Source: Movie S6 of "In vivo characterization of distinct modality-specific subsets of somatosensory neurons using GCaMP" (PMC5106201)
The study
The authors image calcium in dorsal root ganglion (DRG) sensory neurons of living, anaesthetised mice while stimulating the hind paw, to ask which kinds of stimulus individual neurons respond to, normally and in inflammation.

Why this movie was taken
It belongs to the inflammation part. Freund's complete adjuvant (FCA), which produces a long-lasting inflammation, was injected into the sole of the hind paw 24 hours earlier. The surgically exposed L4 DRG on the same side is filmed by confocal microscopy in a single plane. Neurons express the calcium indicator GCaMP3 (green, brighter when calcium rises). During the film the paw receives a pinch with serrated forceps, then cold water (0 °C), then hot water (55 °C); the legend places these at 1–4, 5–8 and 10–13 s of the sped-up playback. One panel, 170 frames, originally acquired at 1.54 frames per second (about 110 s if continuous). No clock, stimulus labels or scale bar are visible in the two frames seen.

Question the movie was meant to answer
In a mouse with an inflamed paw, which DRG neurons change their calcium signal during each stimulus, and do individual neurons respond to one kind of stimulus or to several?

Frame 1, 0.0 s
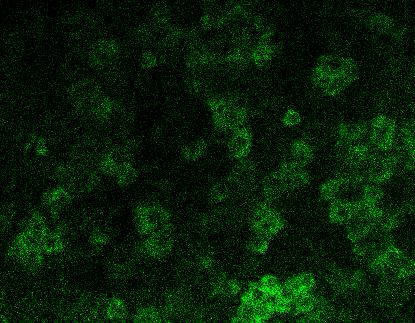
The L4 dorsal root ganglion houses the cell bodies of sensory neurons whose single axon splits, one branch running to the hind paw and the other to the spinal cord. A strong enough stimulus opens transduction channels in the skin endings and triggers spikes; when these invade the soma, voltage-gated calcium channels open and GCaMP3 brightens, so the soma reports what its distant ending detected. Pinch, ice-cold water and hot water will test whether each neuron answers one modality or several. The paw has been inflamed for a day, and in other work inflammatory mediators lower nociceptor thresholds and can recruit normally silent fibres.

At this moment the neurons appear to be at rest: most somata hold only dim GCaMP3 signal, and none stands out as strongly active. Several show a darker centre, as expected because GCaMP3 is largely kept out of the nucleus. Both large and small somata are present, probably including myelinated-fibre neurons and small nociceptors, although one optical section can cut a big cell small. One cluster at the edge of the field is brighter; higher expression, better focus or raised resting calcium could each explain that, and a single frame cannot separate them from ongoing firing.

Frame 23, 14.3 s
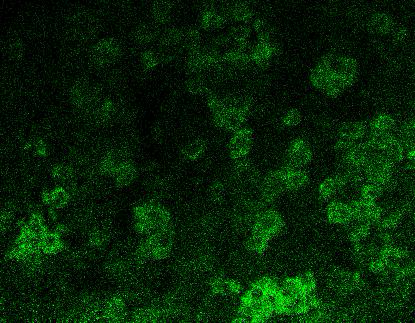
The neurons remain mostly near baseline over these 14 s, with no soma showing the large, abrupt GCaMP3 rise expected from a strong spike burst. A spot at the field's edge, beside the crowded group of somata, brightens by about 12 s and persists. It could be a responding neuron cut off by the field, but tissue drift is equally possible. Other small gains, such as in the cluster on the opposite side, come with slight focus changes: the large isolated soma loses its dark nucleus without clearly brightening.

The brightest cluster stays bright throughout, which argues against a brief burst and favours high expression or raised resting calcium, though steady firing remains possible. A day of inflammation is therefore not driving obvious spontaneous transients here, although GCaMP3 can miss sparse spikes. By the legend's approximate timing the pinch may be starting, but no clear response marks it yet.

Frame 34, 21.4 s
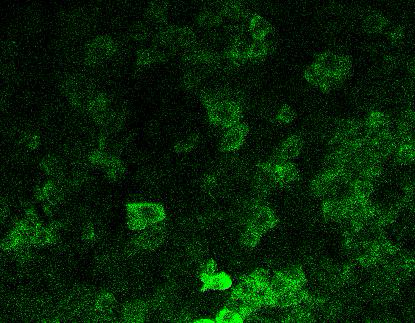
Pinch-sensitive neurons have probably just fired. At 21.4 s, after a quiet interval, GCaMP3 rises sharply in a small soma beside the persistently bright cluster and, less strongly, in its abutting neighbour, in the upper cell of a touching pair and in a small soma at the ganglion's upper side. This speed fits a spike burst invading the soma and opening voltage-gated calcium channels. The timing suits the pinch, though no label confirms it.

The tissue shifts at the same moment, perhaps because the pinch tugs the limb. That shift carries bright cells at the nearby field edge into view, so they may be active but their rise cannot be timed, and smaller gains elsewhere could be focus changes. The strongest gains cannot easily be: their neighbours, including the pair's lower soma, do not brighten with them. The upper soma's flat-cut edge suggests the scan caught it mid-rise or mid-movement.

Most neurons stay dim, probably because their endings lie outside the pinched skin or have higher thresholds. Whether these responders also answer cold or heat remains open.

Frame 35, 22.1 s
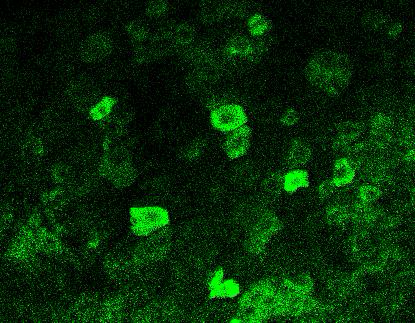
The pinch response is now spreading to many more neurons. Within one frame GCaMP3 rises steeply in at least five somata that were dim or only modestly lit, scattered across the ganglion. The earlier responder with the flat upper edge climbs further, and the cell abutting the first bright soma joins in. Several keep a darker nucleus inside bright cytoplasm, as expected of calcium entering the soma during a spike burst.

Conduction from paw to ganglion should take well under a frame even in C-fibres, so the stagger probably reflects recruitment as pinch force builds, plus GCaMP3's slow rise. The tissue has shifted again, but the large isolated soma and most neighbours stay dim, so refocusing cannot explain the strong gains. Scattered responders favour separate skin inputs over spread between neighbours, though the abutting cells leave coupling possible.

The flat edge persists and moves with its cell, so it is probably largely the cell's real outline, rather than a mid-scan artefact.

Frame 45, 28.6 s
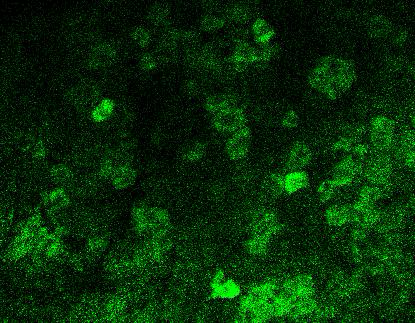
The pinch response is now switching off, at different speeds in different neurons. A last wave joins at about 22.7 s, when four small somata at the ganglion's upper side brighten; their signal halves again by 24–26 s. The flat-edged soma and the ring-shaped upper soma of the central chain also halve by 24.7 s and lie near baseline by about 26 s, as expected when firing stops and pumps and mitochondria clear calcium.

Several other small somata, including the first responder beside the bright cluster, stay well above baseline at 28.6 s, though most are dimming. Size does not set the pace, since both large and small cells recover early, so the slow ones probably kept firing longer, took up more calcium or buffer it differently. Inflammation could prolong firing, but there is no uninflamed comparison here.

The flat-edged soma's lower partner stays dim throughout, arguing against strong coupling there. The chain soma's lower partner brightens weakly for about a second, which could be its own input, spilled light or a weak link. A scan disturbance at 24 s suggests a tissue jerk, perhaps forceps release. Slow gains in the crowded group at one side coincide with altered cell outlines, so may reflect refocusing.

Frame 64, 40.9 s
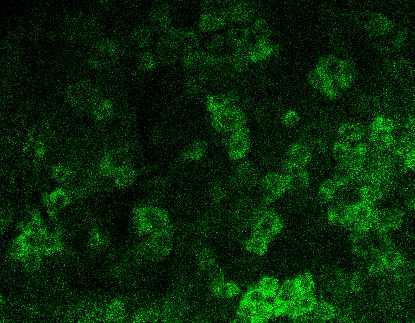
The last pinch responders are now clearing their calcium, returning the ganglion to rest. The isolated small soma on the side opposite the crowded group and the one near the ganglion's centre have halved by about 30 s and lie near their dim level by about 35–37 s. The small soma beside the bright cluster is slower: its signal halves at about 33 s and is still slightly raised near 37 s, approaching a steady level by about 40 s. Their calcium presumably falls through export and uptake into stores once firing wanes, with GCaMP3 unbinding adding some lag. They outlast the fastest responders by roughly ten seconds, but this recovery argues against strong, lasting after-discharge despite the inflammation.

The tissue blurs around 32–35 s and then sharpens, but neighbouring cells stay visible while the responders dim, so defocus alone cannot explain the decline. The bright cluster resolves into separate somata with dark nuclei and no transient, further favouring high GCaMP3 expression. Gains in the crowded group also accompany sharper outlines.

No new responder is clear. Cold may be due about now, so any cold-driven rise would start from a nearly recovered baseline.

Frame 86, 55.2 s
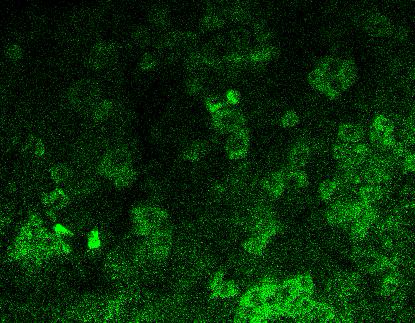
After a quiet stretch, a new set of neurons fires, probably in response to ice-cold water. From 41 to 52.6 s no soma shows a clear transient, so the pinch leaves no obvious continued discharge. GCaMP3 then rises steeply in four small profiles: one at the margin of the compact group opposite the crowded group (53.2 s), the small isolated soma beside it (53.9 s), one at the tip of the central chain that was barely visible before, and a dim soma beyond the crowded group, near the field's edge (both about 54.5 s). A second profile at the chain's tip gains too little to be sure.

The timing suits cold, and small cold-sensing neurons are known to use channels such as TRPM8, though mechanical contact from the water could contribute. Recruitment over little more than a second fits skin cooling past different thresholds. The tissue moves too, but adjacent somata stay dim, so movement alone cannot explain such gains.

The first pinch responder beside the bright cluster shows no comparable rise, and none of the four was a clear pinch responder; two gained slightly then, amid tissue movement. The cold and pinch groups therefore look largely separate.

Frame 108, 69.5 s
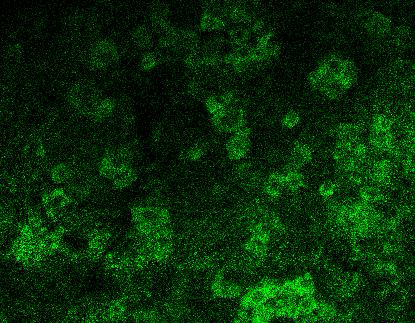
The presumed cold responders are recovering, probably because their firing has waned and pumps and calcium stores are clearing the load. One more neuron joins first: a faint soma at the edge on the compact group's side brightens weakly from about 55 s, while the dim soma beyond the crowded group reaches its peak, a ring of cytoplasm around a dark nucleus, at about 56 s. The compact group's margin soma, the isolated soma beside it and the soma beyond the crowded group have halved by about 60 s. The soma at the tip of the central chain and the faint edge soma are slower, halving at about 65–66 s. Neighbouring somata stay visible in place, so defocus cannot explain the loss. Several responders almost vanish into the background, so their earlier brightness reflected calcium rather than strong resting GCaMP3.

If the cold water is still on, this decline means the endings adapt; if it has been removed, they are simply switching off. Without a stimulus mark, the movie cannot say which.

The diffuse gains among deeper groups at 65–69.5 s come with blurred outlines, so probably reflect focus. The cold set therefore stays smaller than the pinch set, and heat would meet a largely rested ganglion.

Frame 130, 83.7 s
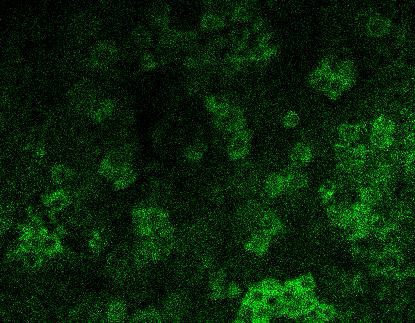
The sensory neurons have returned to rest: over these 14 s no soma shows the steep, sustained GCaMP3 rise seen with the pinch and the presumed cold stimulus. Most earlier responders stay near their dim level. The exception is the small isolated cold responder beside the compact group, which brightens modestly between about 72 and 80 s, to well below half its earlier rise, while the cells around it hold steady. Weak renewed firing is possible, but its outline also sharpens, so a small focus shift may account for it. Neither stimulus therefore appears to have left strong after-discharge, even in nerves supplying a paw inflamed for a day. Sparse firing could still escape GCaMP3.

Signal in the deeper and crowded groups waxes and wanes together with the haze between cells, and nuclei appear and vanish as it does. That pattern fits small focus shifts, probably from breathing, better than calcium entry. The bright cluster again shows dark nuclei and no transient.

By the legend's rough timing hot water may already be arriving, but no heat response is evident. Skin takes time to warm to nociceptor threshold, so the stimulus may be recent or still to come. A quiet baseline would make any heat-driven rise easier to assign.

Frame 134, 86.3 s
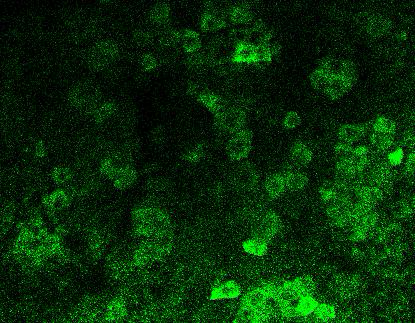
Heat-sensitive neurons have probably begun to fire. The ganglion is quiet to 85.0 s; at 85.7 s GCaMP3 rises in a soma at the outer side of the crowded group and perhaps slightly in the lower cell of an elongated pair. By 86.3 s both are bright, joined by a small soma beside the bright cluster, one or two cells at that cluster's far side, and a group at the ganglion's upper side. Hot water fits the timing, with TRPV1-type channels a likely trigger, though water contact could contribute.

Outlines sharpen and some edges look cut by movement, but the elongated pair's upper cell stays dim, so refocusing cannot explain these gains.

The soma beside the bright cluster is the first pinch responder, and the brightest of the upper group sits exactly where another soma answered the pinch at 22.7 s. Both are therefore probably polymodal, answering pinch and heat. The cold responders show no rise: a soma brightens at the central chain's tip, but it lies beside the cold-sensitive one there, not on it.

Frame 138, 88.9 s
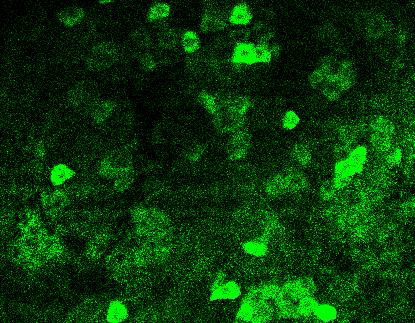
The heat response is probably now recruiting many more neurons, soma by soma over about 2.5 s. At 87.0 s GCaMP3 rises in a small cell at the ganglion's lower edge and in two abutting somata within the crowded group. One on the far side follows at 87.6 s, several upper cells strengthen, and a small isolated soma between the large isolated one and the central chain lights between 88.3 and 88.9 s. The stagger fits skin warming gradually to endings with different depths or thresholds.

Several recruits had answered the pinch: the lower cell of the crowded-group pair and two small upper somata occupy the same places as pinch responders. The late isolated soma did not, and it is not the isolated cold responder, which lies across the ganglion and stays dim. Mechanical and heat sensitivity thus coincide in some neurons while the cold group stays apart.

The crowded-group pair's cells rise together at this frame rate; in the upper pair one cell leads its neighbour by about a frame. Coupling, reported in other work on inflamed ganglia, is possible, but so are separate inputs. The outer crowded-group soma stays well above rest, flickering with movement. The large isolated soma stays dim.

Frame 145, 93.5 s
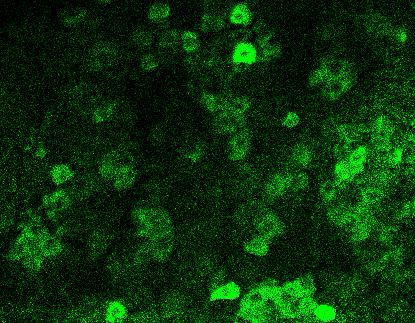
The heat response is now switching off neuron by neuron, with one late recruit. The follower in the upper abutting pair and the lower cell of the elongated pair have halved by about 91.6 s, the latter coming close to its partner's level by 92.8 s. The late isolated soma stays bright to 90.9 s, then drops steeply, and the crowded-group pair dims enough by 93.5 s for separate outlines to reappear. Their neighbours remain visible, so calcium clearance after firing wanes explains this better than defocus.

Other neurons outlast them: the upper pair's leader, the small somata flanking the bright cluster and the lower-edge cell stay bright, although saturated signal could hide early decline. They probably kept firing longer or carry a larger calcium load. The upper pair's divergence argues against strong coupling, without excluding a weak link.

One small profile at the far upper margin rises to about three times its resting signal between 89 and 92 s, a clear late responder whose ending may lie deeper or have a higher threshold. Whether the water was removed or the endings adapted cannot be told.

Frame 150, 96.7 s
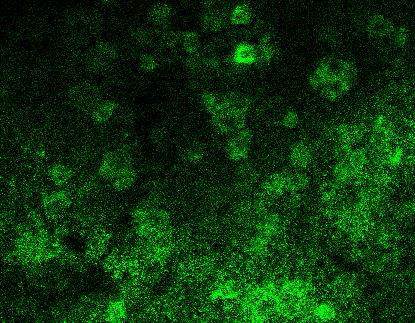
The heat responders continue to clear calcium, and no new neuron fires convincingly. The fairest comparison is 93.5 with 95.4 s, when the tissue sits at similar focus. Over those 2 s GCaMP3 falls in the crowded-group pair, the late isolated soma, the small far-side responder and the late profile at the upper margin, and the elongated pair's two cells now match. Firing has probably stopped in these neurons, leaving pumps and stores to remove the load.

The upper pair's leader, the soma above it, the lower-edge cell and the somata flanking the bright cluster are still bright at 95.4 s. The leader's dark nucleus looks clearer, suggesting that its signal is leaving saturation. These cells probably fired longest or took up most calcium.

The haze across the lower ganglion at 94.8 and 96.7 s blurs cell outlines and clears between, so it reflects tissue movement, probably breathing, not widespread calcium entry. Dimming of the lower responders at 96.7 s is therefore uncertain.

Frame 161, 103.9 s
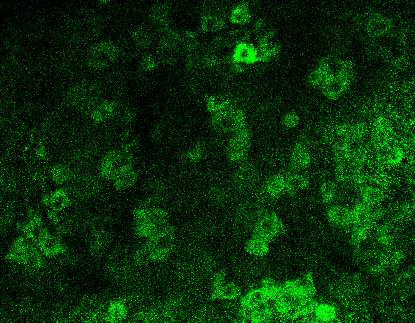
The ganglion is settling after the presumed heat response, with calcium still raised in only a few neurons and no new one firing convincingly. At the comparable sharp phases of the tissue's movement (99.3, 101.3 and 103.9 s), GCaMP3 falls step by step in the soma above the upper pair, the lower-edge cell and the cells flanking the bright cluster, the first pinch responder among them most clearly. The lower-edge cell was still bright at 99.3 s, so its dimming at 96.7 s was largely defocus.

The upper pair's leader and the outermost cell flanking the bright cluster remain the brightest. The leader keeps a ring of cytoplasm around a dark nucleus some 17 s after its rise, while its neighbour stays much dimmer, again arguing against strong coupling. After the pinch this same soma lost half its signal within about 3 s, so generally slow clearance is an unlikely reason. It probably fired longer, perhaps because the skin stayed hot, or took up more calcium than its pumps could quickly remove; inflammation could contribute, but cannot be tested here.

The outer crowded-group soma is bright at 98.0 and 100.0 s, but it has not yet returned to rest and flickers with tissue movement, so this is declining heat signal rather than renewed firing.

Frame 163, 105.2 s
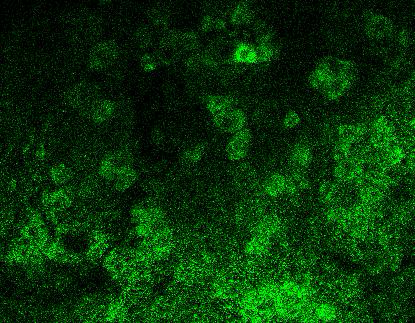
No new firing is evident; the ganglion is still settling after the presumed heat response. Signal does rise across its lower half at 104.5 and 105.2 s, but it fills the spaces between somata as well as the cells. The small cells flanking the bright cluster and the elongated pair lose their outlines together, while broad, faint profiles, probably neurons at another depth, come into view. Calcium entry would brighten individual somata and leave their borders in place, so tissue movement, probably breathing, is the better explanation, as in the earlier hazy phases. Calcium in the lower responders cannot be judged here.

The upper ganglion is less disturbed. There the upper pair's leader still holds raised calcium around its dark nucleus, though GCaMP3 appears to be falling slightly, consistent with slow clearance after firing wanes. Its neighbour again shows no matching rise. The soma above the leader remains visible at 104.5 s, then dims as its outline blurs, so that abrupt drop may be partly defocus.

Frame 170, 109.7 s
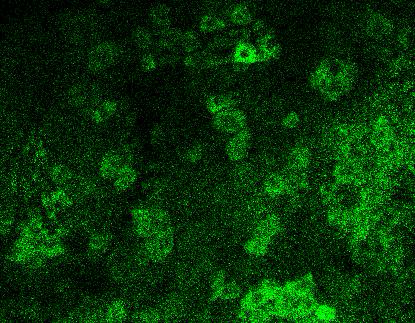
The ganglion ends the film close to rest, with no new neuron firing convincingly. A few neurons are still clearing calcium after the presumed heat response. The upper pair's leader keeps a bright ring of cytoplasm around a dark nucleus about 23 s after its rise. It nearly vanishes at 109.1 s but is back one frame later, too quick for calcium to clear and re-enter, so it briefly moved out of focus. One small soma beside the bright cluster also stays bright, whereas the lower-edge cell, sharp at 105.8 s, is only moderately lit. The soma above the leader reappears as a ring at 105.8 s, confirming that its abrupt drop was largely defocus.

Haze over the lower ganglion comes and goes between frames, and the outer crowded-group soma flickers with it, again suggesting movement.

Overall, different stimuli probably recruited different, partly overlapping neurons. Most responders answered one stimulus, but at least five answered both pinch and probable heat. No cold responder clearly answered either of the others. Without an uninflamed comparison in this film, inflammation's contribution remains open.

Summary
Each DRG neuron sends one branch of its axon to the periphery and the other to the spinal cord. When spikes from the skin reach the soma, calcium enters and GCaMP3 brightens. The neurons were near rest until about 21 s. Pinch, the likely first stimulus, then drove about a dozen scattered somata between 21.4 and 22.7 s. The fastest lost half their signal by 24–26 s, while the slowest took until about 40 s to settle. From 53 to 55 s about five small, different somata rose, probably to ice-cold water; most had halved by 60 s and the rest by about 66 s. From 85.7 s about twenty somata were recruited over roughly 4 s, probably by hot water as the skin warmed. Most were dimming by 93–104 s, but a few still held raised calcium at 109.7 s. Many somata, including the large isolated one, never responded clearly. Focus shifts, probably from breathing, produced the diffuse brightening. No stimulus is marked, so the assignments rest on order and approximate timing.

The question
Largely answered for this ganglion. Three sets of neurons change their calcium, matching the order pinch, cold, heat. Most responders answer one stimulus: the isolated soma opposite the crowded group and the central one are bright after the pinch and dim during the heat response. At least five somata answer both pinch and probable heat: the one beside the bright cluster, the lower cell of the crowded-group pair, the upper pair's leader and two other small upper cells. The cold responders form a separate set. None clearly answers pinch or heat, and the isolated cold soma is a different cell from the isolated soma that lights at 88.9 s. No neuron convincingly answers all three. Focus shifts, single trials and missing stimulus marks make the counts approximate, and nothing in this film isolates inflammation's effect.

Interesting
1. The same neuron clears calcium at different speeds after different stimuli. The upper pair's leader loses half its pinch signal in about 3 s, yet still glows about 23 s after its heat rise. Generally slow pumps cannot easily explain that, so prolonged firing or a larger calcium load is more likely. The difference is fairly certain, the cause is not. Recording spikes alongside calcium, with logged skin temperature, would separate these.

2. Overlap is confined to pinch and heat. Inflammation may have added heat or pinch sensitivity to neurons, or these may be ordinary mechano-heat nociceptors. In the paper's film without FCA in its legend, none of three somata responding to the mechanical stimulus answered heat, but that stimulus was von Frey rather than pinch and the cells are few. Other imaging found polymodality common even in uninjured mice and increasing after nerve injury (PMC11058805). Following the same neurons before and after FCA with identical stimuli would test it.

3. Neurons show no clear spontaneous transients before the pinch or between stimuli, apart from one doubtful, modest gain in a cold responder at 72–80 s. Other work with GCaMP6s did see spontaneous transients in L4 ganglia one to two days after adjuvant (PMC11017743), so activity here may be rare in this field, suppressed by anaesthesia or too sparse for GCaMP3. I am moderately sure that large bursts are absent. Longer unstimulated recordings with a more sensitive indicator would tell.

